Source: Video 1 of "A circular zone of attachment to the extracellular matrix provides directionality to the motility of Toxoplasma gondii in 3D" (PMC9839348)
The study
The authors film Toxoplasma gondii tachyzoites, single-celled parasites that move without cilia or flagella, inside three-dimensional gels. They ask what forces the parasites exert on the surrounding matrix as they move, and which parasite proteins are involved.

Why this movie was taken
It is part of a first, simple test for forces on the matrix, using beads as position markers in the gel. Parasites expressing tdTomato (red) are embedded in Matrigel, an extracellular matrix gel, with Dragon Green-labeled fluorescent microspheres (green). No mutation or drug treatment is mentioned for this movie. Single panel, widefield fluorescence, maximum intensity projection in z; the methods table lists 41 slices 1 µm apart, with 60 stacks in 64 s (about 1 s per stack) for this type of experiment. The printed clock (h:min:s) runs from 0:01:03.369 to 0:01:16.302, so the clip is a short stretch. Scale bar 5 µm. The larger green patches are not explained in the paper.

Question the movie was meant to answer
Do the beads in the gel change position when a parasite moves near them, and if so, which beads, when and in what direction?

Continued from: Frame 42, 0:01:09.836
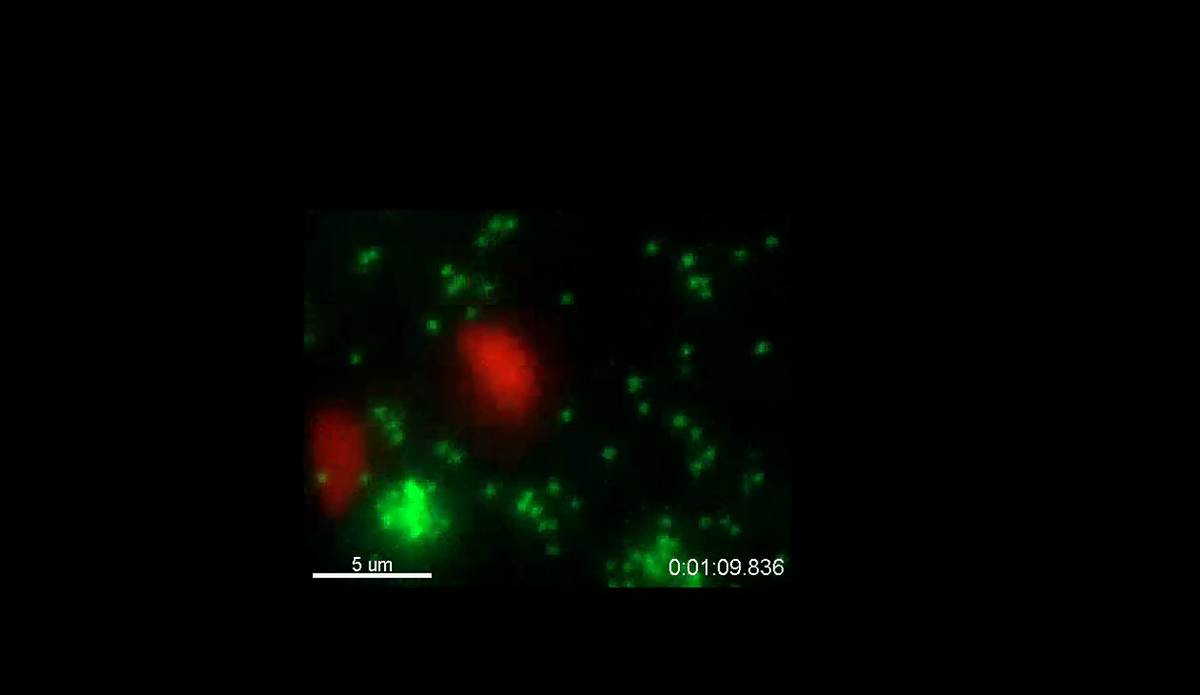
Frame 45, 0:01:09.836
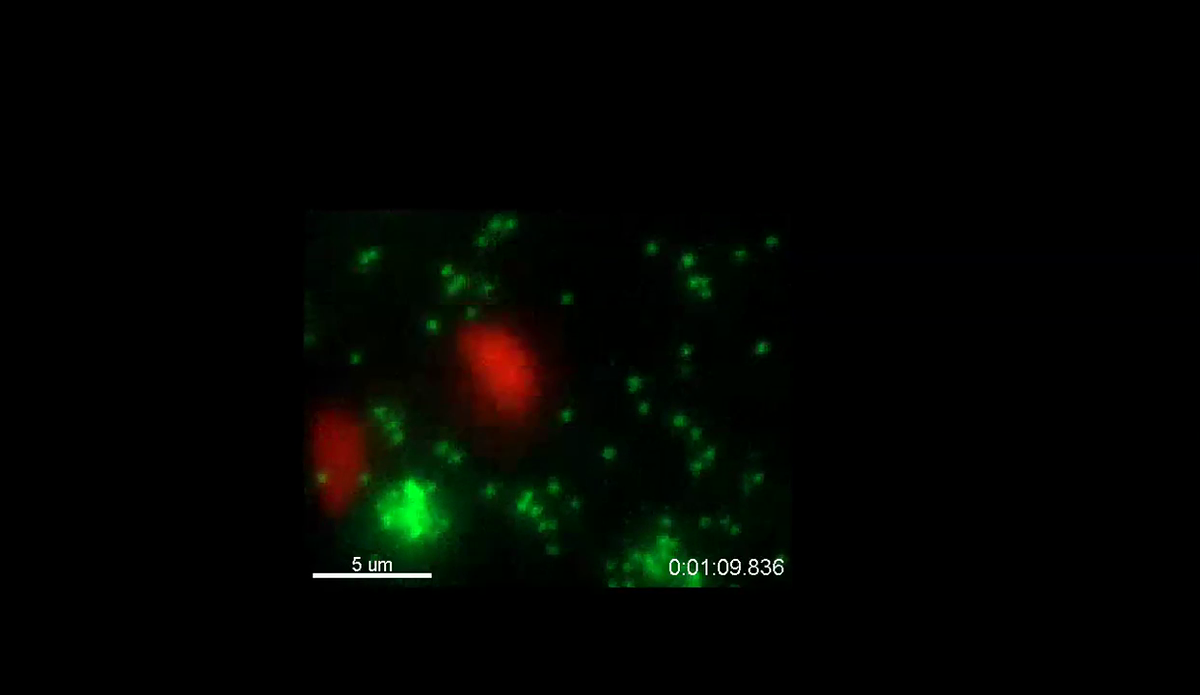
The gliding tachyzoite and the gel around it show no new behaviour, because the clock still reads 0:01:09.836 and this is the same time point held. The parasite has not paused, and the bead drawn in ahead of it, now about 1.5 µm from its leading flank in projection, has not been shown to stay under tension. The case for traction still rests on two successive inward steps of that bead, supported by its outer neighbour and by beads behind moving toward the cell.

The next step matters because the cell is closing on that bead. If adhesins are gripping connected fibres, the bead should keep moving inward or rearward along the flank, then perhaps spring back once the grip is released. If the advancing body mainly displaces matrix, the bead should instead be pushed aside as the front arrives.

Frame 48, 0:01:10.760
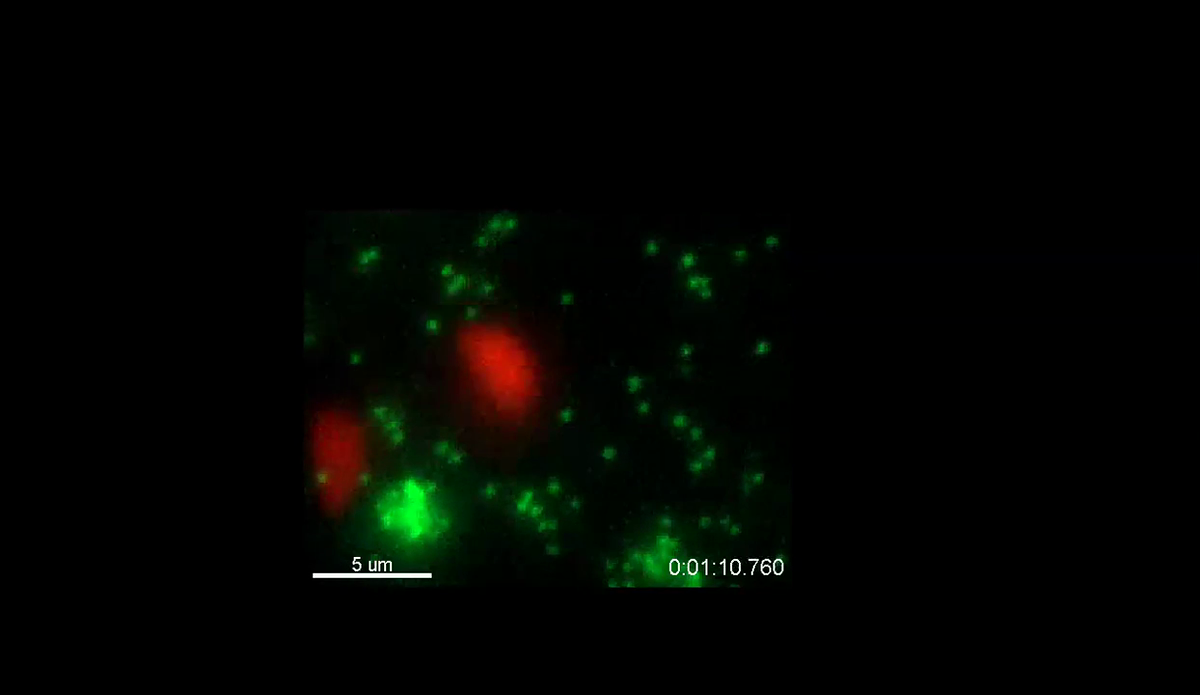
The gliding tachyzoite shows no advance or turn over this 0.92 s, and the gel shows no pull, push or recoil: the drawn-in bead beside its leading flank, its outer neighbour and the bead behind all hold their places. A pause with the grip maintained could look like this, but I doubt it is one. The cell stops abruptly after steps of 1 µm or more, and even distant beads lose their usual jitter, so the same stack has probably been shown under a new clock time, as at 0:01:07.065.

The image therefore cannot say whether the motor is still driving adhesins rearward or whether the drawn-in fibres are still loaded. It does suggest that the clock runs ahead of the recorded stacks, so speeds worked out from single clock steps are somewhat overestimated. Whether the bead follows the flank, springs back or is pushed aside remains untested.

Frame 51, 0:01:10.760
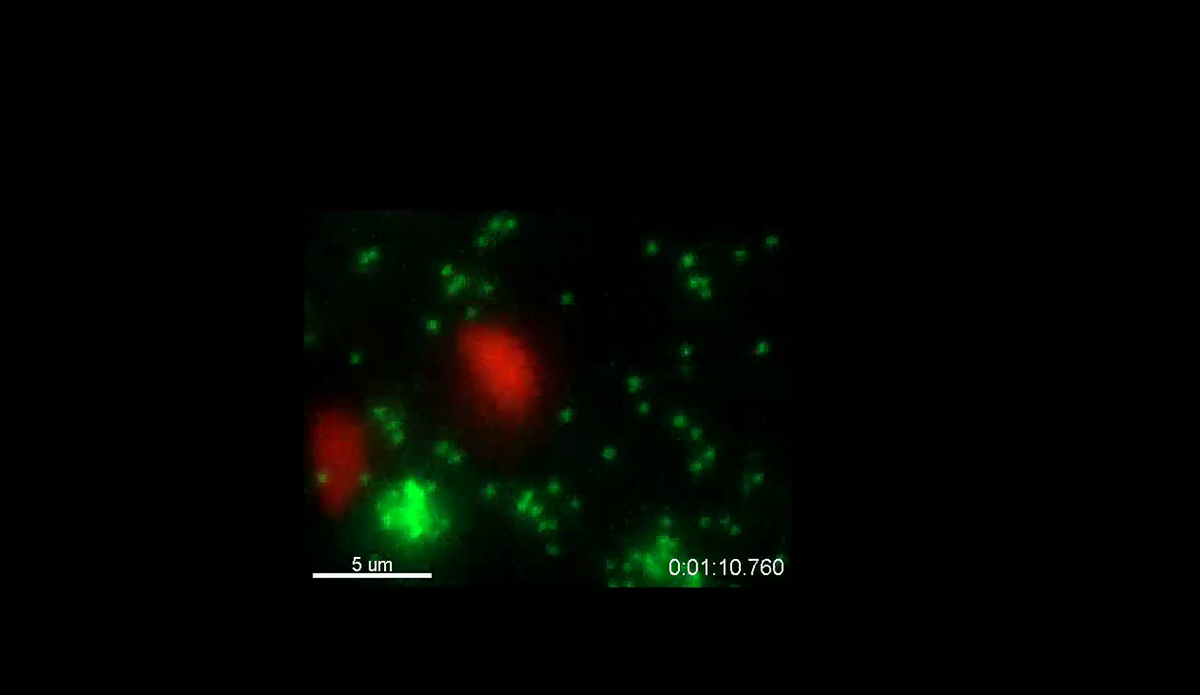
The gliding tachyzoite and the gel around it show no new behaviour, because the clock still reads 0:01:10.760 and this is the same time point held. The unchanged bead beside the parasite's leading flank, its outer neighbour and the bead behind therefore say nothing more about whether adhesins still hold the matrix under tension or whether it has been permanently rearranged.

The size of the next step may help explain the missing movement. A double step of about 2 µm would mean that a stack was lost while the parasite kept gliding; an ordinary step of about 1 µm, as followed the still image at 0:01:07.065, would mean that the clock simply ran ahead of the stacks. A much smaller step would be the first real sign that the parasite is slowing, because it would be measured between distinct images in which distant beads also move.

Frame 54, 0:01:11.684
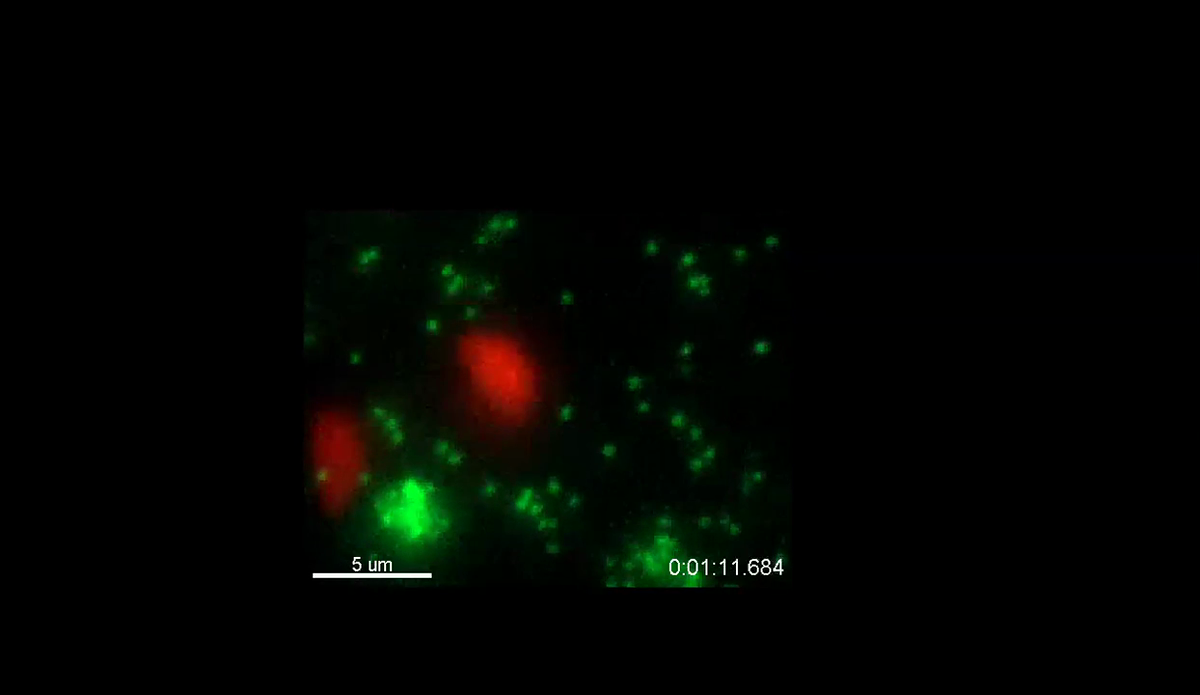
The tachyzoite has slowed to a creep, advancing only about 0.2 µm since its last distinct position after steps of 1.1 to 1.6 µm, with its front half slightly broader, perhaps because it is tilting in depth. Distant beads jitter again, so this is a new image and the slowdown is real in projection. It follows the turn that began a few steps ago. In other work in Matrigel, tachyzoites move in bursts and decelerate as their path bends and twists more, sometimes pausing before the next burst (PMC3906025), so this may be the slow phase of a corkscrew cycle. Weaker motor coupling, greater resistance or travel along the optical axis could also account for it.

The gel does not spring back as the cell slows. The drawn-in bead and its outer neighbour each move about 0.1 µm further, partly toward the cell, and the bead is not pushed aside. The beads behind hold still. This fits a maintained grip on connected fibres, but a bead over the stationary lower parasite shifts similarly, so this step alone is weak evidence for continued traction.

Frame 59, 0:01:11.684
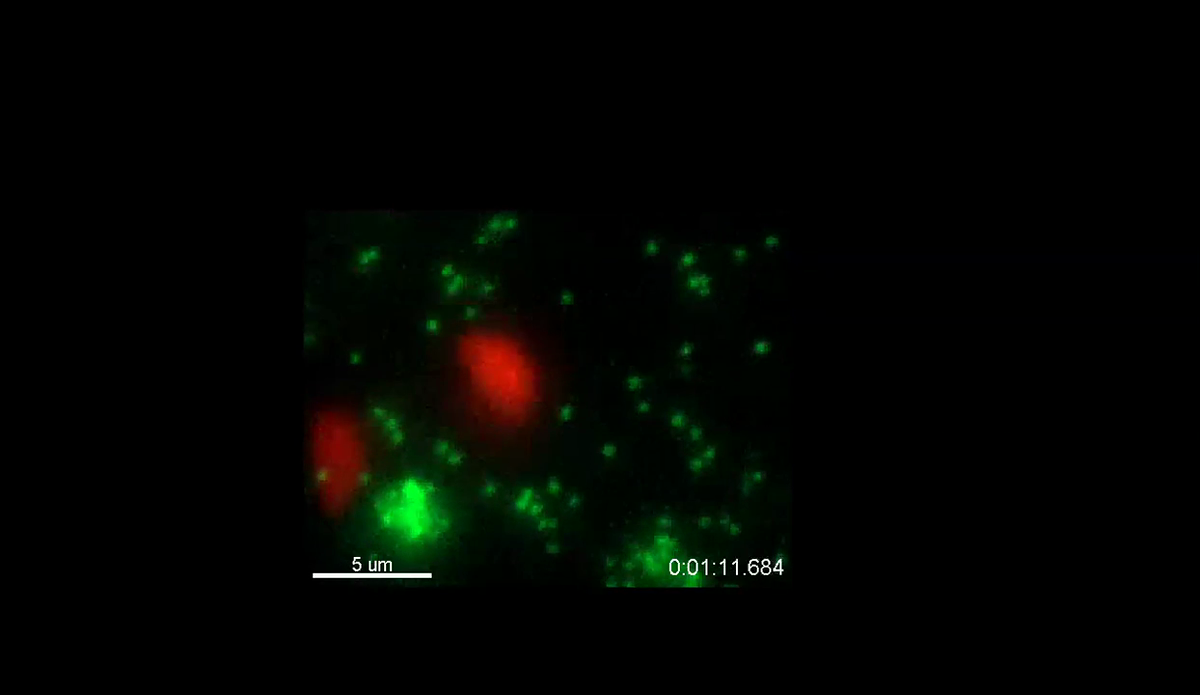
The slowed tachyzoite and the gel around it show no new behaviour, because the clock still reads 0:01:11.684 and this is the same time point held. The cell has not come to a full stop, and the steady positions of the drawn-in bead beside its front and its outer neighbour do not show that adhesins are still holding the fibres.

A faint tdTomato haze extends beyond the leading end, but it does not explain the slowdown: a similar haze lay ahead of the cell, stronger than behind it, while it was gliding fast. It is probably light from out-of-focus planes, so it cannot show that the parasite has now begun to tilt. A shorter, rounder outline at the next time point would favour a turn through depth; a fixed outline with little advance would favour a real slowdown; and renewed advance with an elongated outline would show that the slow phase had been brief.

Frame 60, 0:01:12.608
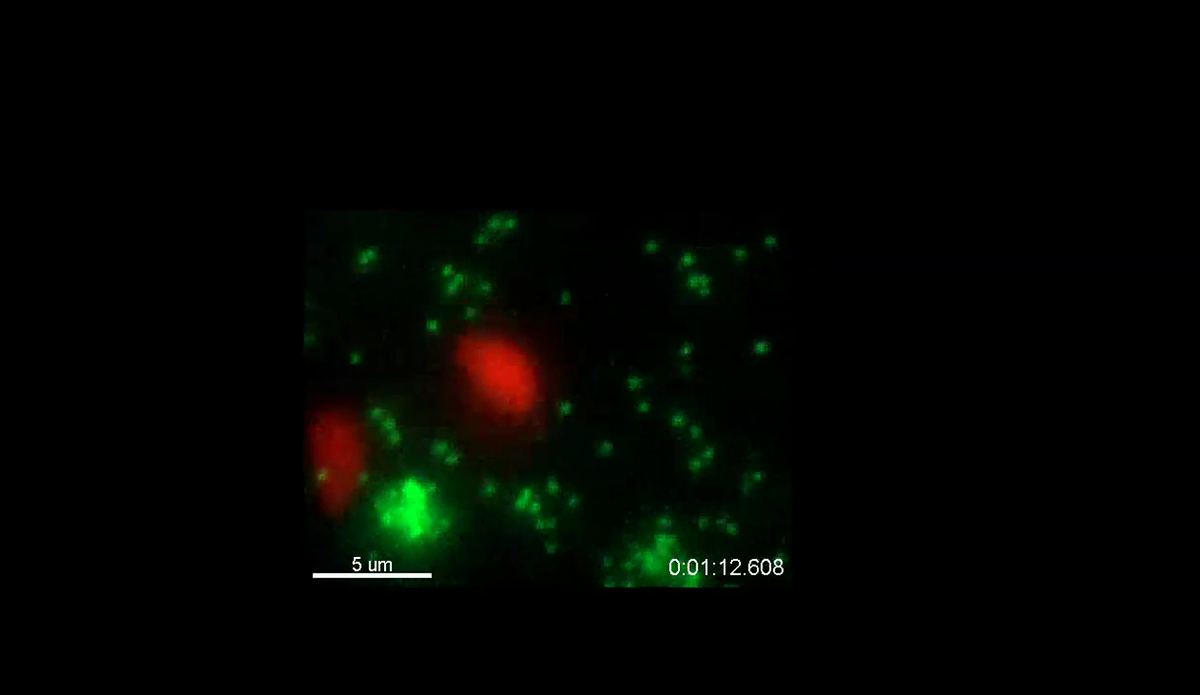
The tachyzoite pivots instead of advancing: its centre moves less than 0.1 µm while its long axis swings about 10° and its leading end turns toward the drawn-in bead, so the motor has probably not simply disengaged. The projected outline hardly shortens, so a tilt through depth is possible on a corkscrew turn but not shown; a real slowdown with pivoting fits equally well.

The gel beside the leading end still looks under traction. The drawn-in bead moves another 0.15 to 0.2 µm rearward along the flank, and its outer neighbour shifts by a similar amount toward the cell. Neither springs back nor is pushed aside, as expected if bound adhesins are hauling connected fibres. The beads just behind hold still. The row beside the lower parasite shifts about 0.1 µm away from the turning cell, as do some distant beads, so local drift may contribute; the steps' repeated direction is the stronger evidence.

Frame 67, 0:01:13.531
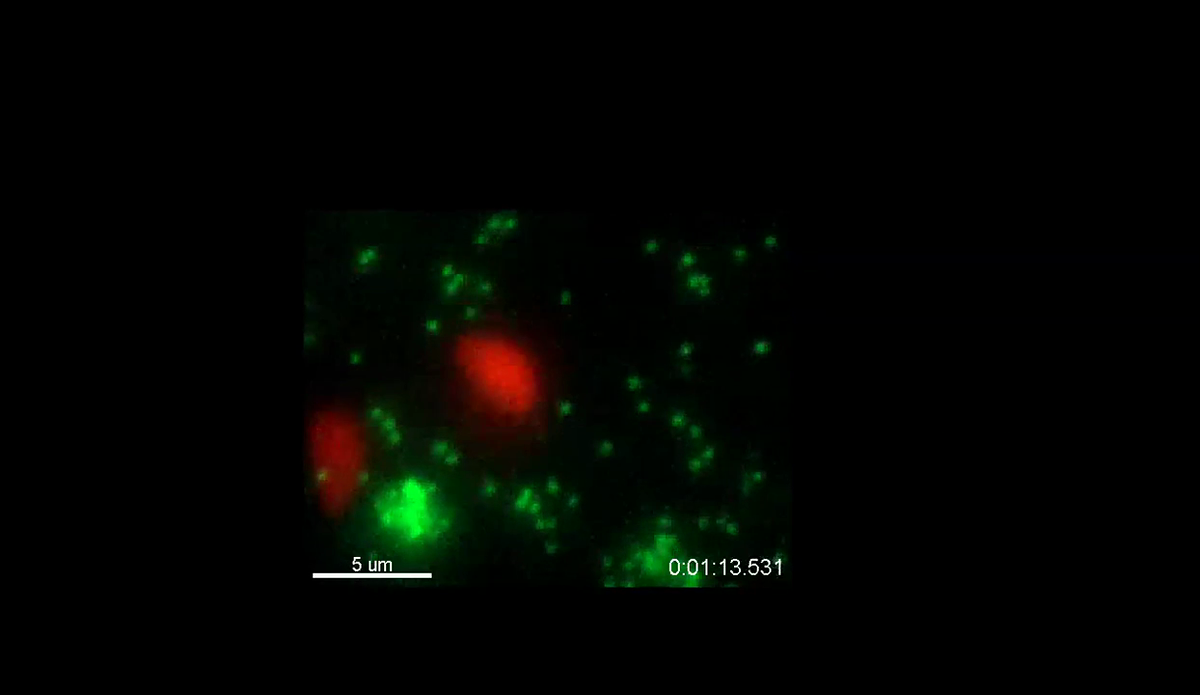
The gliding tachyzoite shows no advance, pivot or tilt over this 0.92 s, and the gel neither tightens nor recoils. The drawn-in bead beside the leading end, its outer neighbour and the beads behind all hold their places, as do the distant beads and those by the lower parasite.

This is the third such complete standstill, after 0:01:07.065 and 0:01:10.760. Their spacing of three to four clock steps points to a clock running faster than new stacks were recorded, rather than to a motor that keeps stopping.

The slowing and pivot just before this are different, because the parasite and nearby beads did change position in those steps. Whether the cell is finishing a turn through depth, and whether the pulled matrix will follow it or spring back, therefore stays unresolved; the bead's unchanged position is not evidence of sustained tension.

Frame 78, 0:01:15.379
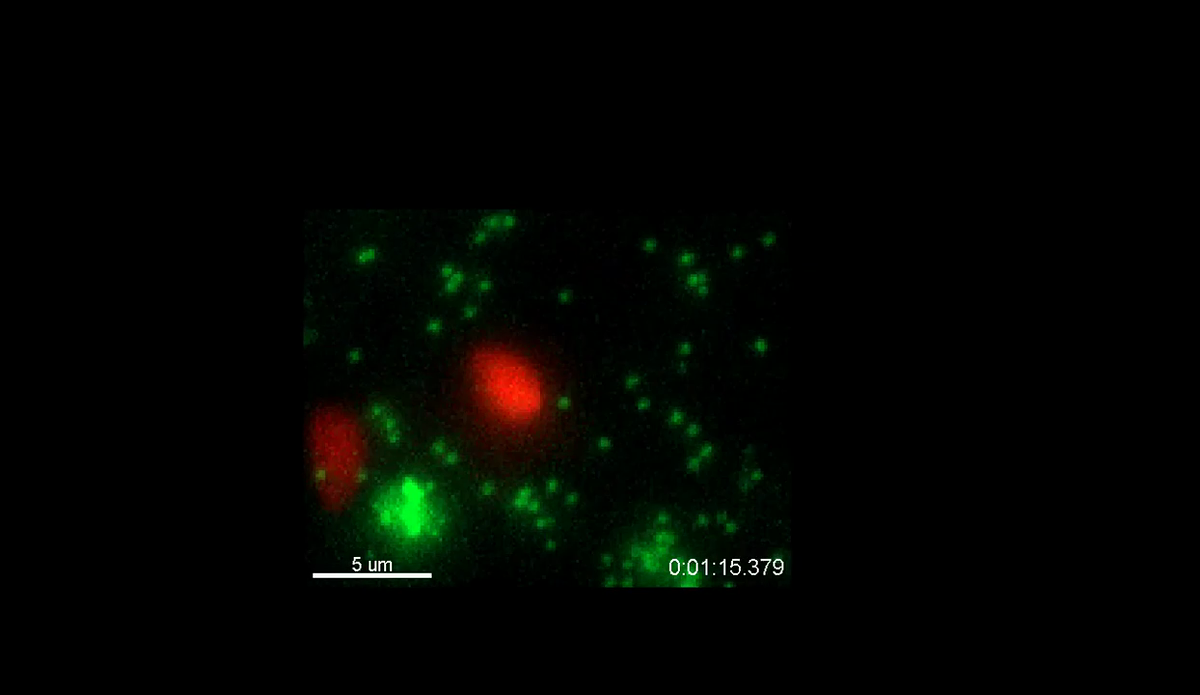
The tachyzoite has started advancing again after the pivot, gliding about 0.7 µm in 1.85 s with most of the gain in the second half, and its axis swings little. The motor is evidently still working, though more slowly than in the earlier surges. The rear moves up more than the front, so the projected cell shortens, which may mean that it is tilting into depth.

The gel keeps closing in, now mainly from behind. Most beads share a shift of about 0.1 µm, best read as drift. Against it, the bead left behind and one bead of the group the cell passed earlier each move about 0.2 µm toward the departing parasite. Both have been following it in small steps, whereas their close neighbours show only drift. The bead beside the leading flank and its outer neighbour move only about 0.1 to 0.15 µm beyond drift, mostly rearward or sideways. The flank bead is neither pushed aside nor carried forward, and it has not sprung back. Adhesins hauling on connected fibres would produce inward motion on both sides, though matrix closing into vacated space could explain the beads behind. The lower parasite shifts only with the general drift.

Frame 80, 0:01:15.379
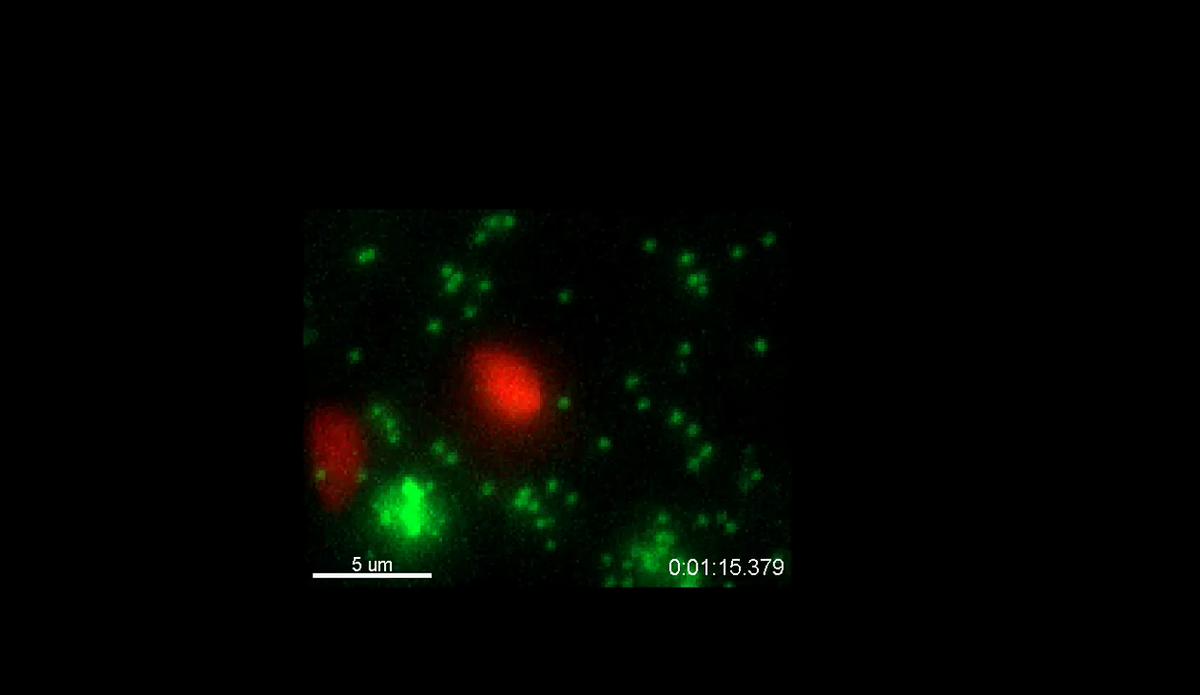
The gliding tachyzoite and the gel around it show no new behaviour, because the clock still reads 0:01:15.379 and this is the same time point held. The parasite has therefore not stopped after its renewed advance, and the bead beside its leading flank keeping its place does not show that the fibres are still under tension.

The held image does weaken one detail of my last note: the parasite's margin facing that bead is cut unnaturally straight, probably by video compression, so the shortening I read as a dive into depth is less certain.

If adhesins still grip fibres linked to the flank bead, the next step should carry it further rearward as the cell advances. A return toward its original position would suggest elastic recoil after release, whereas staying put while the cell passes would leave lasting rearrangement and sustained load unresolved.

